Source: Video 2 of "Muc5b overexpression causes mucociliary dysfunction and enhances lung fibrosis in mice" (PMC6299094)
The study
The authors make mice that produce extra Muc5b, a gel-forming airway mucin, from transgenes driven by either an Scgb1a1 or an SFTPC promoter fragment. They examine mucus transport and the lung's response to bleomycin injury, and test a mucolytic compound.

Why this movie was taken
It is the example for the SFTPC-Muc5b transgenic genotype; a companion movie shows a transgene-negative littermate. The trachea was removed from an 8-12-week-old mouse, opened to expose the luminal surface, equilibrated for 30 min at 37 °C, and imaged by micro-optical coherence tomography with the beam scanned along the longitudinal direction. There is no stain or fluorescent marker: grey level is reflected light, shown as a single cross-sectional view. The stated acquisition speed is 100 frames per second at 256 lines per frame; the movie's playback rate is not given. No clock, scale bar or label is visible in the two frames supplied.

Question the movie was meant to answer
What do the mucus layer, the periciliary layer, ciliary beating and particle transport look like at the tracheal surface of this genotype?

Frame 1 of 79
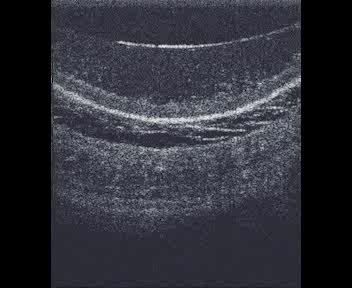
The tracheal lining clears itself by coupling secretion to ciliary motion. Ciliated cells beat within a watery periciliary layer and propel overlying mucus, whose gel is built by Muc5b and related mucins, toward the larynx with its trapped particles. In other mouse work, SFTPC promoter fragments act mainly in alveolar type II cells and distal epithelium, so extra Muc5b may be modest in the trachea itself. The movie probes whether this genotype alters surface layers, beating or transport there.

The excised wall still holds liquid on its lumen: a thin, smooth reflection probably marks the air-liquid boundary, and faintly scattering fluid, presumably mucus-containing, fills the broad space beneath. The hazy layer lining the wall is probably epithelium, resting on a strongly reflecting band of basement membrane and lamina propria. Deeper strands and dark clefts suggest loose submucosal connective tissue, and the thick speckled zone below is probably cartilage. An alternative is that the haze is mucus or cilia and the bright band is the epithelial surface.

No separate periciliary layer or individual cilia can be resolved here. The scattered bright grains could be particles or speckle, so this one frame establishes wall structure and surface liquid, but neither beating nor transport.

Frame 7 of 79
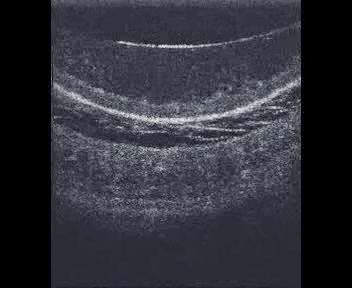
The epithelium changes fastest at its luminal edge while the wall beneath it holds still. The strongly reflecting band, the strands and clefts below it and the air-liquid boundary stay in register, so neither wall movement nor a change in liquid depth explains the shifting patches. The largest change sits in a thin strip along the luminal edge of the haze, whose bright grains are rearranged from frame to frame; the deeper haze changes less.

That layering fits epithelium on the band with moving cilia, or mucus stirred by them, along its top. It makes my first reading, with the band as basement membrane and lamina propria, more likely than the alternative. Compression adds some flicker everywhere but would not favour one anatomical layer.

In other work cilia of excised mouse trachea beat about 9 times per second at rest and 17-23 when stimulated (PMC2654158). If these are consecutive acquired frames, the interval is about 60 ms, roughly one beat, so no beat rate can be read. I cannot follow a clump along the surface, and neither normal nor impaired clearance can be inferred yet.

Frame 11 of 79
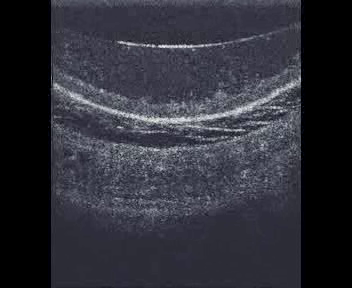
The epithelial surface stays active at its luminal edge, but nothing is visibly carried along it. The haze keeps the same thickness above the strongly reflecting band while the strip at its edge changes texture far more than the tissue beneath. That again fits epithelium topped by moving cilia, with or without a little mucus.

Over the lowest part of the trachea's curve, the edge breaks into short upright streaks that persist in the last two frames. These could be ciliary tufts part-way through a stroke, but compression could produce a similar texture, so I would not call them a beat.

A brighter patch on the adjoining slope flickers yet stays almost in place, as would mucus held at the surface or a raised part of the epithelium. If every acquired frame is shown, only 40 ms has passed. At about 40-55 micrometres per second, measured in mouse trachea in other work (PMC2654158, PMC8959816), mucus would advance only about 2 micrometres, so a stationary patch does not mean stalled clearance.

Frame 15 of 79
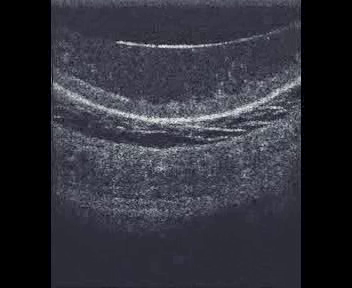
The epithelium shows its luminal boundary most clearly here: on the slope opposite the bright surface patch, which I will call the first slope, the haze's edge condenses into a thin reflecting line parallel to the strong band. The line sharpens, weakens and sharpens again while its end nearest the trough stays nearly fixed, so its reflectance is fluctuating and nothing is being carried along. The tissue just below changes much less, so the fluctuation belongs to the surface itself, probably cilia changing posture at the apical membrane, or a mucus film they stir. Four frames are too few to read a beat rate.

The upright streaks in the trough have softened, which weakens my suggestion that they were ciliary tufts. Above the opposite, second slope, faint looping wisps reach into the liquid and hold their place over the last few frames. They may be mucus strands tethered to the surface, a guess that needs a longer stretch. No dark periciliary gap separates out beneath the line, and transport along the surface remains unseen.

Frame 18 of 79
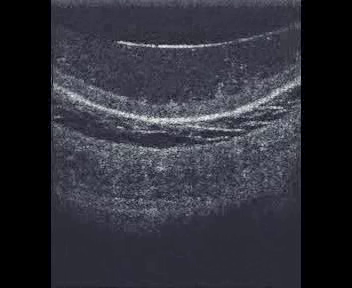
The luminal edge of the epithelium reorganises again while the wall beneath stays fixed. The thin reflecting line along the first slope persists for one frame, then breaks into grains. One short upright projection stands from the edge and is gone in the next frame, yet the haze keeps its thickness and nothing slides along it. A bare, fixed apical membrane should not fragment this way, so moving cilia, or a mucus film they stir, fit the line better. At 10 ms per frame, if none are skipped, the break-up would take a fraction of a ciliary beat.

In the liquid above that slope, small flecks change shape and creep toward the wall, by about a tenth of the haze's thickness at most. The wall does not move with them, so these may be loose particles or mucus threads in slowly moving liquid, but three frames are too few to be sure. Opposite, the looping wisps fragment, but a bright clump at their base remains, so mucus tethering stays possible though unproven. No repeating beat or periciliary gap can be read.

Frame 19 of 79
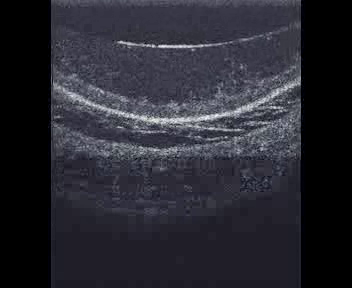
The tracheal surface gains no new biological event in this step. The wall, the connective-tissue strands and clefts and the air-liquid boundary all stay in register, and the epithelial haze keeps its thickness. The probable cartilage beneath seems to vanish below a straight, blocky edge, but this is video compression discarding its fine texture, since tissue cannot disappear along such a line. The epithelium lies above that edge and keeps its detail, so the earlier break-up of the line on the first slope, seen in intact frames, is not explained by this loss.

On the second slope, the bright clump and the flecks above it keep their places, as tethered mucus would. So would freely moving mucus, which at mouse tracheal speeds reported elsewhere would advance less than a micrometre in 10 ms, if no frames are skipped. Ciliary beat rate and transport remain unread.

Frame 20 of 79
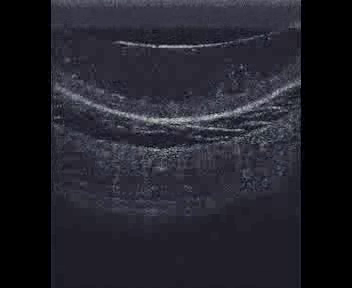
The tracheal surface shows no biological change I can trust in this step. The strongly reflecting band, the main connective-tissue strands and the air-liquid boundary stay in place, so the wall and liquid depth are steady. The lumen suddenly looks emptied of its faint scatter and the epithelial haze thinner and patchier, but the losses follow square blocks and the whole image dims, deep tissue included. This is compression, not mucus being cleared or epithelium retracting.

The flecks above the second slope and the raised clump at the haze's edge survive while the surrounding liquid goes blank. They are therefore probably real, stronger scatterers, plausibly mucus strands or trapped debris, whereas the fainter scatter I took for mucus-containing fluid could be largely noise.

Some deep texture repeats almost exactly from the previous frame, so blocks may be carried over, and the flecks' fixed position in this one step says nothing about tethering. Beating, a periciliary gap and transport remain unreadable.

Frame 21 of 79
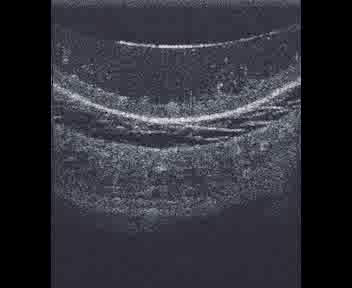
The tracheal wall regains its full texture in this step, but this is recovered image detail, not a tissue response. The epithelial haze, the connective-tissue strands and the probable cartilage all fill in together, while the strongly reflecting band and the air-liquid boundary stay put. No biological process would restore separate layers at once, so this supports the view that the previous thinning was compression.

With detail back, the haze again follows the band as a fairly even layer, as epithelium with its cilia would, although a settled mucus coat remains possible. Much of the liquid stays blank beside it, so the haze scatters more strongly than the fluid. No dark periciliary gap separates the two.

Flecks still cluster in the liquid above one slope, with a bright clump close to the haze's edge, probably mucus or debris. Their pattern differs from the last frame, but I cannot match individual flecks, so neither drift nor tethering can be read, and ciliary beating is still unresolved.

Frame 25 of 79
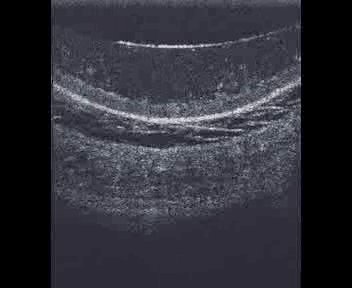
The epithelium keeps a stable luminal boundary along the first slope, where the thin reflecting line broke up earlier. Over these frames the haze's edge there sharpens from scattered grains into a nearly continuous line parallel to the strong band, close to where it lay before. Image recovery probably explains much of the sharpening, but re-forming in place shows that the line marks a fixed level at the epithelium's surface. Its grains still change from frame to frame much more than the tissue below, so a ciliary carpet moving on the apical surface fits both the fixed level and the restless brightness; a stirred mucus film is possible too. The layer beneath the line still scatters light, so it looks more like cells than a clear periciliary gap.

Faint grain returns to parts of the liquid while the space above the air-liquid boundary stays smoother, so some scatter may be real mucus or debris rather than noise. The clump and flecks near the second slope flicker roughly in place. At 10 ms per frame, 40 ms is too short to judge transport, and no repeating ciliary stroke can be followed.

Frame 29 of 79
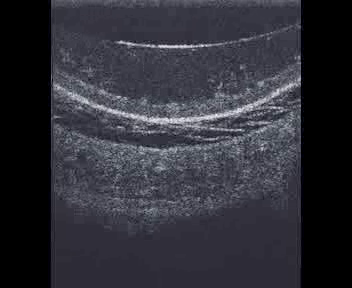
The luminal edge of the epithelium keeps its position while its reflectance shifts along the first slope. The brightest stretch of the thin line first lies farther up the slope, then the line breaks into grains and the brightest ones end near the trough. A passing mucus clump would keep one direction, so this reversal is not transport. Cilia changing posture, beneath or within a mucus film, could alter the reflection this way, and the steadier tissue just below argues against speckle or compression alone.

A small mound where the slope meets the trough persists throughout, probably raised epithelium or attached mucus. A fleck cluster in the liquid above the slope can now be matched across the interval. It creeps toward the wall and slightly away from the trough, by under a tenth of the haze's thickness, while the wall stays still. It is probably a real scatterer such as mucus or debris in slowly moving liquid, although a strand crossing the imaged section could look the same. At 10 ms per frame, 40 ms is too short to give its path. The wall and liquid depth hold steady, with no distinct periciliary gap or repeating beat.

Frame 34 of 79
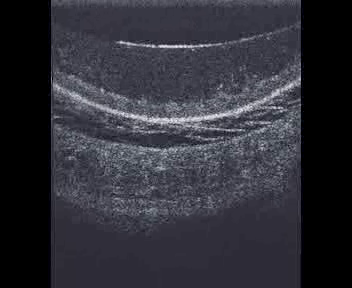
The tracheal surface and the liquid above it behave differently here. One slanted fleck, just above where the second slope meets the trough, can be followed in every frame. It stays within its own width, keeping the same distance from the epithelial haze, so it is a real scatterer, probably a mucus strand or trapped debris. Above the first slope, by contrast, the loose flecks creep toward the wall by about a tenth of the haze's thickness. Liquid there is probably moving slowly, while the slanted fleck is held, perhaps in gel attached to the surface. At 10 ms per frame, 50 ms spans roughly half to one ciliary beat, and the fleck shows no clear to-and-fro motion.

Farther up the second slope, the haze's brightest spot fades in one place and another appears well away within one frame, too abruptly for mucus carriage. Changing reflectance is likelier, so my earlier reading of that patch as one stationary mucus clump looks doubtful. No mucus is seen carried along the surface, and no periciliary gap or repeating beat emerges.

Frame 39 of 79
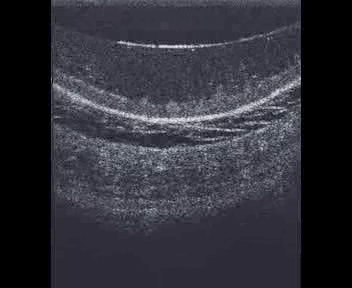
The tracheal surface carries small raised structures that hold their places while their reflectance changes. The slanted fleck above the second slope dims and broadens, and haze fills in beneath it until it looks like the tip of a pointed mound continuous with the epithelial layer. It shifts neither along nor toward the wall, so my frame 34 suggestion of a separate scatterer held above the surface may be wrong. It is more likely mucus attached to the surface, or a tuft of cilia or epithelium seen edge-on.

In the trough, a rounded patch beside the persistent mound stands out more clearly through the final three frames. It is not new: the same spot has been brighter than its neighbour since the start, as a strongly scattering part of the epithelium would be, or mucus resting on it.

On the first slope, the thin line again re-forms in place, favouring a fixed surface whose cilia or film vary in reflectance. The layer below still scatters, so it is not a clear periciliary gap. Loose flecks above that slope edge slightly away from the trough. No repeating stroke is visible, and 50 ms, if frames are consecutive, is too short to judge clearance.

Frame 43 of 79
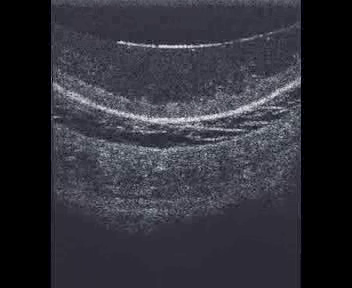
The epithelium shows its luminal boundary on the second slope too, while its surface structures stay anchored. From the third frame a faint reflecting line gathers along the haze's edge, parallel to the strong band, much like the line on the first slope. Similar lines on both slopes favour a continuous layer, probably the apical surface with its cilia, although a mucus film would follow the same contour. The tissue beneath still scatters, so no clear periciliary gap appears.

A fleck at the lower end of this line stays in place throughout, so it is probably attached mucus or debris, or part of the surface itself. The pointed mound nearer the trough keeps its base while its tip broadens and blurs, which could be stirring by cilia or speckle. The rounded trough patch keeps its place as well.

Above the first slope, loose flecks keep creeping toward the wall and away from the trough, so the liquid there is not at rest even though attached structures are. No stroke repeats, and about 40 ms at the stated rate remains too short to judge clearance along the surface.

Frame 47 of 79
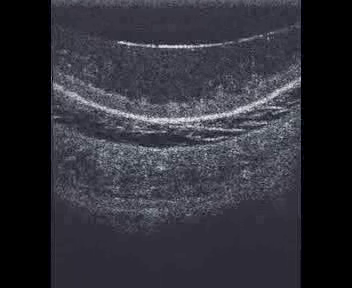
The tracheal surface keeps its anchored pattern, but the luminal edge is less uniform than my last note implied. The faint line along the second slope breaks up within a frame and does not re-form in this interval, leaving a ragged, grainy edge, so it is weaker evidence for a continuous layer there. On the first slope, the line stays recognisable in place while its grains change, as a fixed surface carrying moving cilia or a stirred film would.

Where the second slope's line ended, grains now form a faint upright column reaching into the liquid. This may be a mucus strand lifted from the surface, but its grains change too much between frames to show upward flow. The pointed mound nearer the trough keeps its base as its outline varies, consistent with attached mucus or raised epithelium. The rounded trough patch stays put and as bright as before.

Loose flecks above the first slope continue toward the wall by a small fraction of the haze's thickness. The wall and liquid depth hold steady. No periciliary gap, repeated stroke or transport along the surface can be read.

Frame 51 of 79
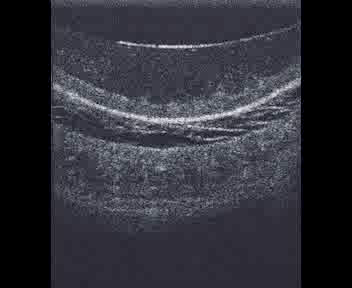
The tracheal surface keeps its anchored pattern, with no net transport along it. Through the first four frames the pointed mound beside the trough stays on the same base while its tip only flickers, and a slanted fleck remains there in the fifth. That persistence still fits mucus attached to the surface, or a raised part of the epithelium, better than a clump being carried past.

The grainy column farther up the second slope does not last. Within a frame or two its grains spread into a loose cloud over the haze, without rising or sliding, so my frame 47 suggestion of a lifted mucus strand now looks weak. Stirred mucus could rearrange this way, but so could speckle. Above the first slope, before the last frame, flecks go on creeping toward the wall, which the attached mound does not.

In the last frame the liquid empties and the haze's edge coarsens in square blocks, as at frame 20, so this is compression and not clearance. The wall and liquid depth hold steady. At the stated rate this is only about 40 ms, and neither a periciliary gap nor a repeating ciliary stroke is resolved.

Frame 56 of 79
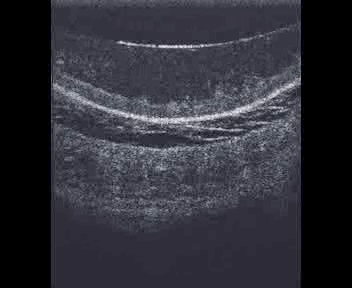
The tracheal surface keeps its anchored relief while loose flecks in the liquid move slowly past the first slope. The slanted fleck beside the trough regains a pointed mound beneath it on the same base, then changes outline without advancing. Its return in place after compression had blurred it strengthens attached mucus or raised epithelium over a passing clump. In the trough, the rounded bright patch keeps the place and brightness it had before the blurring, so it is probably a strongly scattering part of the epithelium, or mucus fixed over it.

The flecks above the first slope creep toward the wall by about a tenth of the haze's thickness, as particles in slowly stirred or settling liquid might. On that slope the luminal line sharpens again in its old position. A short, smooth streak also follows the upper second slope, so the line there can re-form. Both fit an apical surface with cilia, or a mucus film.

The wall and liquid depth are steady. No periciliary gap or repeated stroke is resolved, and 50 ms at the stated rate cannot separate slow surface clearance from stasis.

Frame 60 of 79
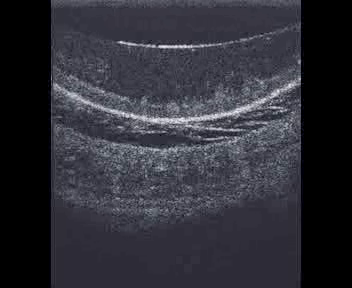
The tracheal surface keeps its anchored relief, and nothing travels along it. The rounded patch in the trough holds its place and nearly its outline in all five frames, as it has since the start, so it is probably a strongly scattering part of the epithelium or mucus held over it. Beside it, toward the first slope, a smaller upright projection softens in the middle frames and stands out again in the same spot. Cilia changing posture could do this, but one return about 30 ms later is not a beat.

The first slope's luminal line breaks into grains, then is clearest farther up, along its old contour. That fits uneven reflectance from moving cilia on a fixed surface, or from a film, better than carriage. Across the trough, the pointed mound broadens on the same base, again consistent with attached mucus or raised epithelium.

In the liquid above the first slope, the flecks again creep toward the wall and away from the trough, so attached and loose scatterers can be told apart. The wall and liquid depth are steady. No clear periciliary gap is resolved, and 40 ms at the stated rate still cannot separate slow surface clearance from stasis.

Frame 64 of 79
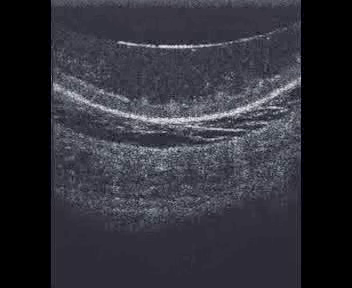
The epithelium's luminal edge stays in register with the wall while its reflectance redistributes, and I see no net transport along it. On the first slope, the line breaks into grains, then its lower stretch sharpens over the last two frames along the old contour. The brightness changes from patch to patch without any clump moving between them, while the tissue beneath stays calmer, so a ciliary carpet moving on a fixed apical surface, or a film stirred in place, fits better than carriage.

The small upright projection beside the trough again fades and returns in place within two or three frames. Read as a stroke, that is faster than the 9-23 per second measured for mouse tracheal cilia elsewhere (PMC2654158), and two returns do not make a rhythm, so I would not take a beat rate from it.

Across the trough, the pointed mound fades into low haze with loose flecks above, although its base stays bright. I overstated its permanence: the tip may be soft mucus being rearranged, or weak scatter lost to speckle or compression, on a lasting base. The rounded trough patch blurs a little in the last frame but keeps its place. No periciliary gap is resolved.

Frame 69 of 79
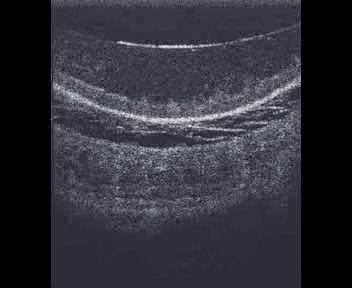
The epithelium keeps its anchored luminal contour, with no net transport visible along it. On the first slope the thin line fades to grains, then re-forms, and ends clearest farther up the same contour. Its brightness has now moved both up and down the slope across the movie, which fits patchy reflectance from the ciliated surface better than carriage.

In the trough, the rounded patch is plain again in the spot it has held since the first frame, nearly 0.7 s earlier if frames are consecutive. Mucus moving at about 40-55 micrometres per second, as in mouse trachea elsewhere (PMC2654158, PMC8959816), would have gone some 25-40 micrometres, so this favours a fixed or tethered scatterer.

On the second slope, ragged clumps and loose flecks give way to a more even haze, and the pointed mound's tip does not clearly return. That supports weak, changeable scatter over its base, possibly stirred mucus or speckle. Above the first slope the flecks still creep toward the wall.

The wall and liquid depth hold steady, with no clear periciliary gap or repeating stroke resolved.

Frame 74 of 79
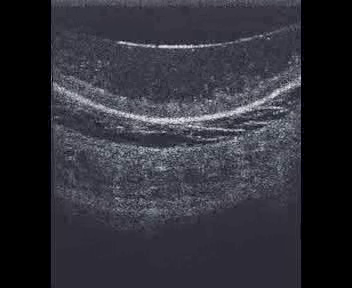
The tracheal surface keeps its fixed contour while loose material drifts in the liquid above it. Two small fleck clusters sharpen above the first slope and keep their shape for the last four frames, creeping about a pixel's breadth toward the wall while the wall itself stays still. Blocks carried over by compression would not move, so these are probably mucus strands or debris in slowly moving liquid, though a strand tilted through the imaged section could look the same. They are not tethered as firmly as the structures on the surface.

On that slope, the luminal line fragments, then a bright spot lights up part-way along its old contour for the last two frames. It appears in place, which suggests local reflectance from cilia on the apical surface, or from a film, rather than carriage.

Across the trough, an upright clump re-forms near the old pointed mound, so my frame 69 doubt about its return was premature. Changeable mucus on a fixed site, or a raised part of the epithelium, would fit. The rounded trough patch softens in outline at the end.

The wall and liquid depth are steady, and neither a periciliary gap nor a repeating stroke is resolved.

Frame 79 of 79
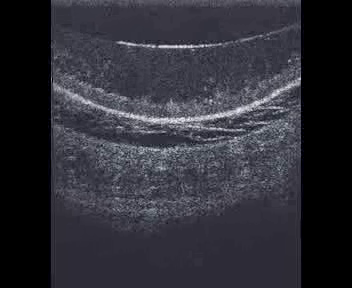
The epithelium ends the movie with its luminal contour intact, its surface still restless, and no mucus visibly carried along it. On the first slope the bright spot fades, the thin line re-forms in place, and its brightest stretch finishes farther up, again fitting patchy reflectance from cilia on the apical surface, or a stirred film. The fleck clusters above that slope loosen as they keep creeping toward the wall and away from the trough, as loose mucus or debris in moving liquid would. In the trough, the rounded patch sharpens into a pointed tuft that stays through the last three frames. It could be epithelium, mucus or cilia, but it shows no stroke.

If all frames are consecutive, the movie spans about 0.8 s, enough for several ciliary beats. The luminal strip has changed about two and a half times as much between frames as equally bright tissue below, which makes ciliary beating, or stirring by it, the likely cause; no common beat rate stands out. The liquid's drift is real but mostly toward the wall, so it is not a clearance rate. There is no scale, and no clear periciliary gap was resolved. Any effect of the SFTPC-Muc5b transgene needs measurements compared with the littermate.

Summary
The tracheal lining clears particles by secreting mucus onto a watery periciliary layer, where beating cilia drive the mucus toward the larynx. Muc5b helps build that gel, and the transgene is meant to add more. If every acquired frame is shown, the movie lasts about 0.8 s.

Throughout, the wall and liquid depth stay steady. The hazy layer above the strongly reflecting band, probably epithelium with its cilia, keeps its contour. The fastest change in the whole section lies in a thin strip along its luminal edge, about two and a half times that of equally bright tissue below. Speckle and compression, severe near 0.19-0.20 s, affect the deep tissue too, so the extra change at the surface is probably cilia beating, or mucus stirred by them. On one slope this strip shows as a thin line that breaks up near 0.18 s and re-forms in place by about 0.25, 0.56 and 0.79 s. A rounded patch in the trough and the base of a mound beside it hold their places throughout. Loose flecks in the liquid above the first slope instead creep toward the wall and away from the trough.

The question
The movie answers this partly. For layers, frames 1, 34 and 79 show liquid beneath a probable air-liquid boundary and a hazy layer on the wall. Flecks above both slopes may be mucus or debris, but no continuous mucus layer and no clear periciliary gap separates out. On beating, the surface strip is active in every part of the section, with faster fluctuation than the tissue beneath, yet no shared rhythm stands out and no single stroke can be followed, so there is no beat frequency. On transport, the flecks above the first slope shift by roughly a quarter of the haze's thickness per 0.1 s, mainly toward the wall; nothing is seen carried along the surface. This could be stirring, settling or a strand crossing the section, and without a scale it is not a clearance speed. The littermate's movie has a similarly restless luminal edge; one movie of each cannot establish a genotype effect.

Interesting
1. The liquid over the trough is a little over three times as deep as the haze. If the haze is epithelium, this is probably pooled or residual preparation fluid rather than native surface liquid. The depth ratio is fairly secure; its cause is a guess. Calibrated imaging after varied rinsing, in both genotypes, would test it.

2. Attached and loose scatterers behave differently. Flecks above the first slope drift, whereas a slanted fleck and the mound base on the second slope stay fixed. Mucus may be anchored locally while the liquid above is stirred. The drift is secure, its cause is not. Longer recordings in two perpendicular scan directions with tracer beads, then staining the same site for Muc5b and acetylated tubulin, would test this.

3. A lens-shaped dark space persists between the connective-tissue strands and probable cartilage. It could be a vessel, fluid-rich tissue or separation during dissection. Its persistence is certain, its identity unknown. Matched histology with endothelial and lymphatic markers, including littermates, would test it.

